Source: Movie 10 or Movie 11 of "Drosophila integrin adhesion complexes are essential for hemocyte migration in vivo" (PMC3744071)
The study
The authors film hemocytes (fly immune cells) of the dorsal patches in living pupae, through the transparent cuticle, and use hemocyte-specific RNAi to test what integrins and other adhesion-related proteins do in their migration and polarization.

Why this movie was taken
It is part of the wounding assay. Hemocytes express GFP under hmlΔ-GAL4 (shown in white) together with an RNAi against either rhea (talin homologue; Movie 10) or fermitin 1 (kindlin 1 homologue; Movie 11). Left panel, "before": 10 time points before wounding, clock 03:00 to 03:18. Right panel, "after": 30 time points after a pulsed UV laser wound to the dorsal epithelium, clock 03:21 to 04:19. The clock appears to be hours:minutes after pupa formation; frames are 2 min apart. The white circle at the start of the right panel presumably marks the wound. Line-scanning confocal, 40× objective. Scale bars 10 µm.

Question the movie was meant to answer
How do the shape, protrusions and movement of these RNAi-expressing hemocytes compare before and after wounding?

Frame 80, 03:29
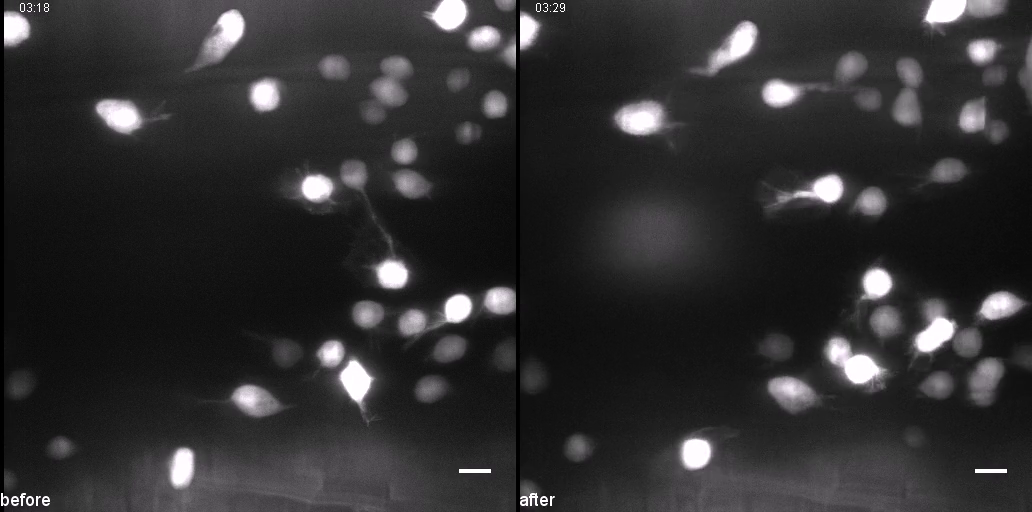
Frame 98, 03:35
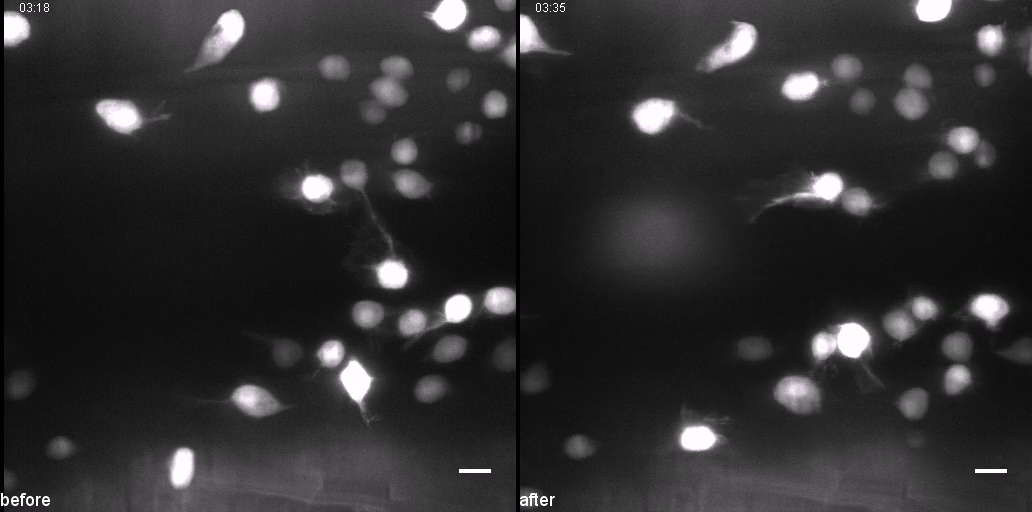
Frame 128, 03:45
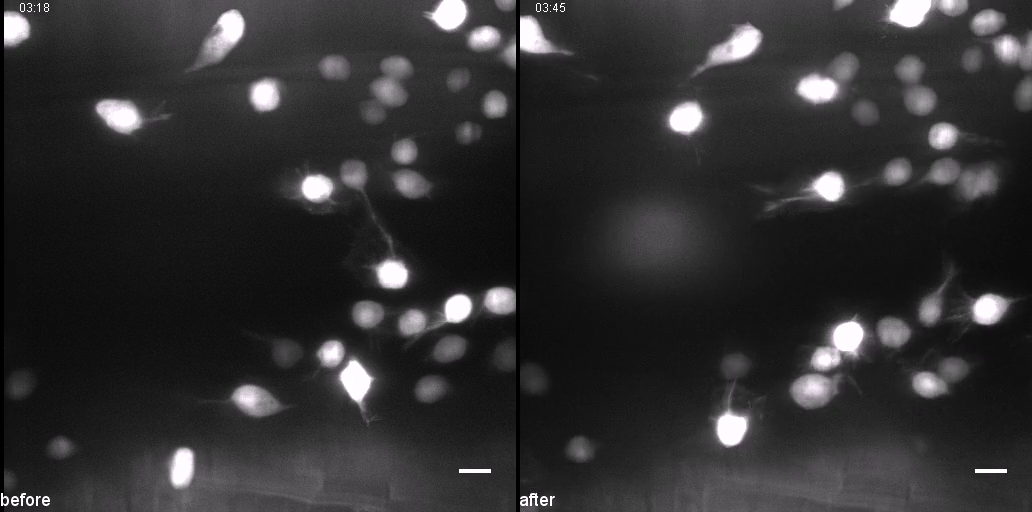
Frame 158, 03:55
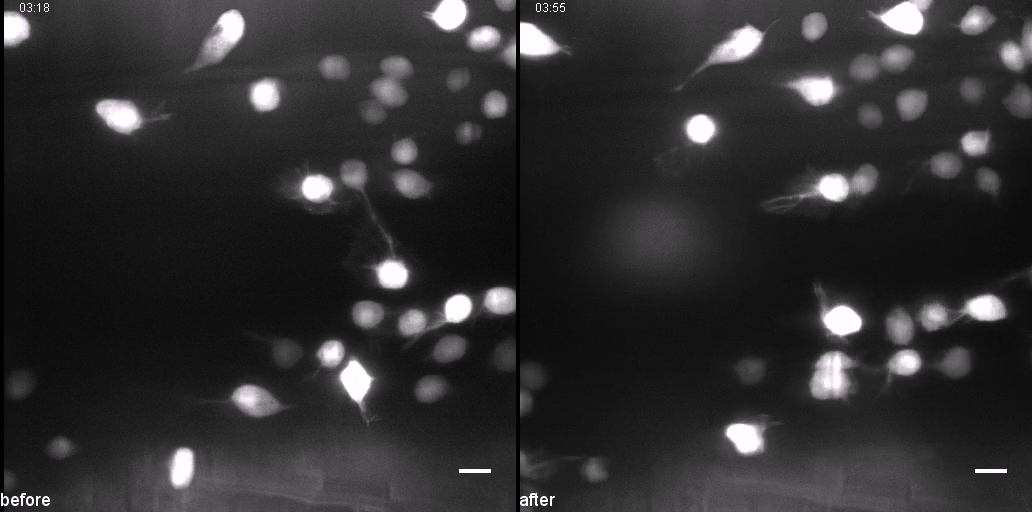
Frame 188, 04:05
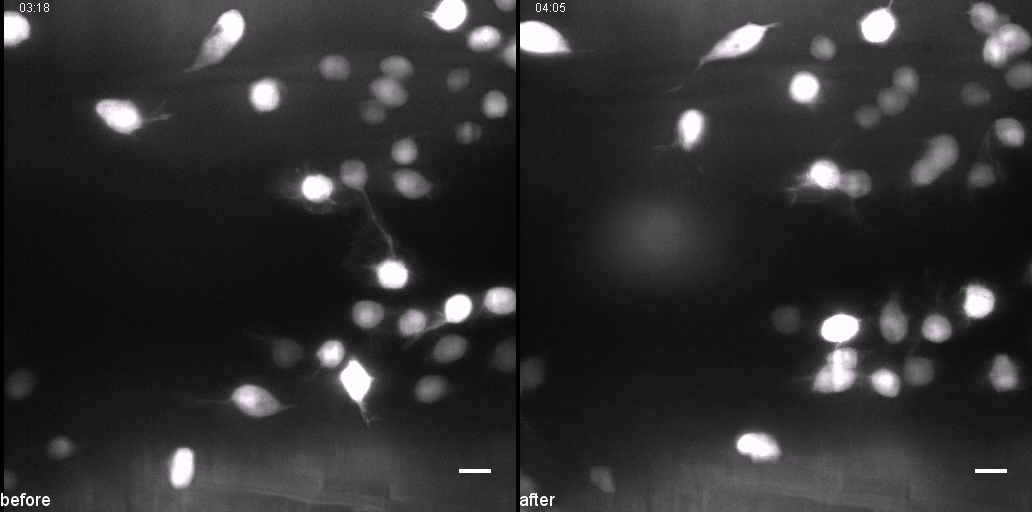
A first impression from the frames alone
All three brief visitors appear in the same gap, suggesting a hemolymph channel. Seen: short-lived cells or blurred, cut-off cell images occur at 03:31, 03:41 and 03:57, each in the same cell-poor strip and for one time point. The notes treat them separately; their shared place is the new point. Inference: the strip could be a lacuna where hemolymph flows, with rows of attached hemocytes on either side. Circulating cells would then enter the patch by a fixed route, and flow could set the layout of the rows. Three events are few, and visitors are easiest to notice in an empty strip.

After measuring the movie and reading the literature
Fleeting blood cells do not reveal a channel
Three times in one fly pupa, blood-cell images appear for a single time point in a sparse strip, but in the two cases that show a direction they line up across the strip rather than along it, and an attached cell had been in the same strip minutes earlier, so a blood channel is not shown.

What cannot be tested comes first: the movie has no separate depth slices, no flow marker and no images between time points. Free drift, flow and detachment are therefore inferred.

In this prepupa, hemocytes of a dorsal patch sit in loose rows. The first reader saw visitors at 03:31, 03:41 and 03:57 in one cell-poor strip and proposed a hemolymph channel.

The visitors are real: 3 of 3 are absent at the time points before and after, they are the three largest one-time-point brightenings in the post-wound panel, and bottom tissue stays still. In 2 of 3, several images of varying sharpness appear within one time point. The simplest reading is one loose cell caught at successive depths of a projection; several cells are not excluded, and the Methods mention projection only for speed analysis. If the 03:31 column is one cell, crawling at the paper's 1.6-2.1 µm/min could not span its 55 µm.

The channel is not supported. In 2 of 2 events with a readable direction, images line up across the strip; the 03:31 column continues into the lower cluster. An attached cell with a broad lamella and a cable occupied the strip until 03:31 (bright area 986-1154 px at 03:21-03:29). Visitors are also easier to notice there: a pasted copy of the 03:57 cell gave a 1000 px signal in 66% of strip positions against 3-5% in the rows, or 89% against 44-52% at 600 px.

Several measurements go against my own reading. At 600 px, three of three in the strip has chance 0.03 (0.14 at half brightness, 0.46 at 1000 px), so visibility may not explain all the clustering. The first visitor came while a resident was still there. The 03:57 cell could be an attached neighbour. A possible fourth event at 03:33, in the cluster, may be a displaced resident. Only 1 of 5 other movies, s13, clearly shows multi-image cells.

Two bright residents leave their places between 03:31 and 03:33 and saturated area falls, consistent with detachment; a change of depth would look the same.

Figs 1-3, the supplementary PDF and the text read do not mention such visitors. The nearest opened paper, PMC4357286, reports larval cells entering circulation from patches and returning; PMC3863427 reports detachment by 2 h after pupariation and leaves currents open. What remains new is only one more probable case, in one adhesion-RNAi pupa.

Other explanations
1. Fixed hemolymph channel along the strip (first reader), about 7%. For: 3 of 3 events within about 95 px in x and 6 px in y centroid; chance 0.03 at the looser threshold. Against: 2 of 2 events with a readable direction are displaced across the strip (if each is one cell), the 03:31 column goes on through the cluster, an attached resident was there until 03:31, and no outline shows in the 10th-percentile image, although GFP would not label a wall.

2. Attached neighbours making fast excursions, about 17%. For: 03:41 and 03:57 cells lie next to the lower row and may bear protrusions; a cell new at (470,350) at 03:59 could be the 03:57 visitor resettled about 32 µm away. Against: mean speeds of 1.6-2.1 µm/min for these genotypes are too slow for a 55 µm column in under 2 min, if it is one cell. This weighs on 1 of 3 events.

3. Twitch, wound reflex or heartbeat, about 4%. Against: sub-pixel bottom-tissue shift and sharp neighbours. A twitch shorter than a slice, or flow driven by one, is untested.

4. Imaging artefact (reflection, blending), about 4%. Against: neighbours are not doubled and the dark band at 03:31 is only a gap between ghosts (29 grey against about 20 background). Reflection was not tested separately.

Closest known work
Nearest: PMC4357286 (opened at passages): larval sessile clusters exchange with circulating hemocytes; cells are seen in its videos entering circulation from patches and leaving it to become sessile. Same: patch and circulation exchange by time-lapse z-stack. Differs: larva, no adhesion RNAi, no route.

PMC3863427 (opened at passages): at puparium formation hemocytes leave dorsal patches, and by 2 h APF some have detached from the integument; self-propulsion could not be told from tissue rearrangement and hemolymph currents. Nearly the same stage and tissue; the passages do not describe single visitors or a channel.

PMC4194352 (opened at passages) and PMC8728012 (opened at passages): larval wounds capture circulating hemocytes by adhesion.

PMC6122984 (abstract only): circulating hemocytes pulsed through pupal wing veins, a true channel elsewhere.

Left as new: only that probable visitors are also seen at about 3.5-4 h APF in one talin or kindlin RNAi pupa. A lacuna between rows of a dorsal patch was not found in 10 or fewer title and abstract searches, and is not shown here.

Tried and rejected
- Whole-animal twitch: not supported by bottom-tissue registration at the three times. Larger shifts reported at some later time points (21, 22, 24, 25, 29) look unreliable and were not used.
- Duplicate or spliced frames: only the regular repeat of each time point.
- Dark band as line dropout: not below background.
- Visible wall of a lacuna: none, but the label would not show one.
- s2 (Movie 1): the time-point detection found only 15 image changes in 133 frames, no transient above 284 px, small field; not a useful negative.
- A first registration and detectability run crashed and was rerun.
- Transient counts in s12 and s13 are dominated by fast crawling, so genotypes were not compared by count.
- Not run: z-slice separation, flow and bead tests (data do not exist); a second template for detectability (half-brightness was run: strip 79%, cluster 21%, upper 16% at 600 px, so 52% of detected right of x290 in strip, chance 0.14).

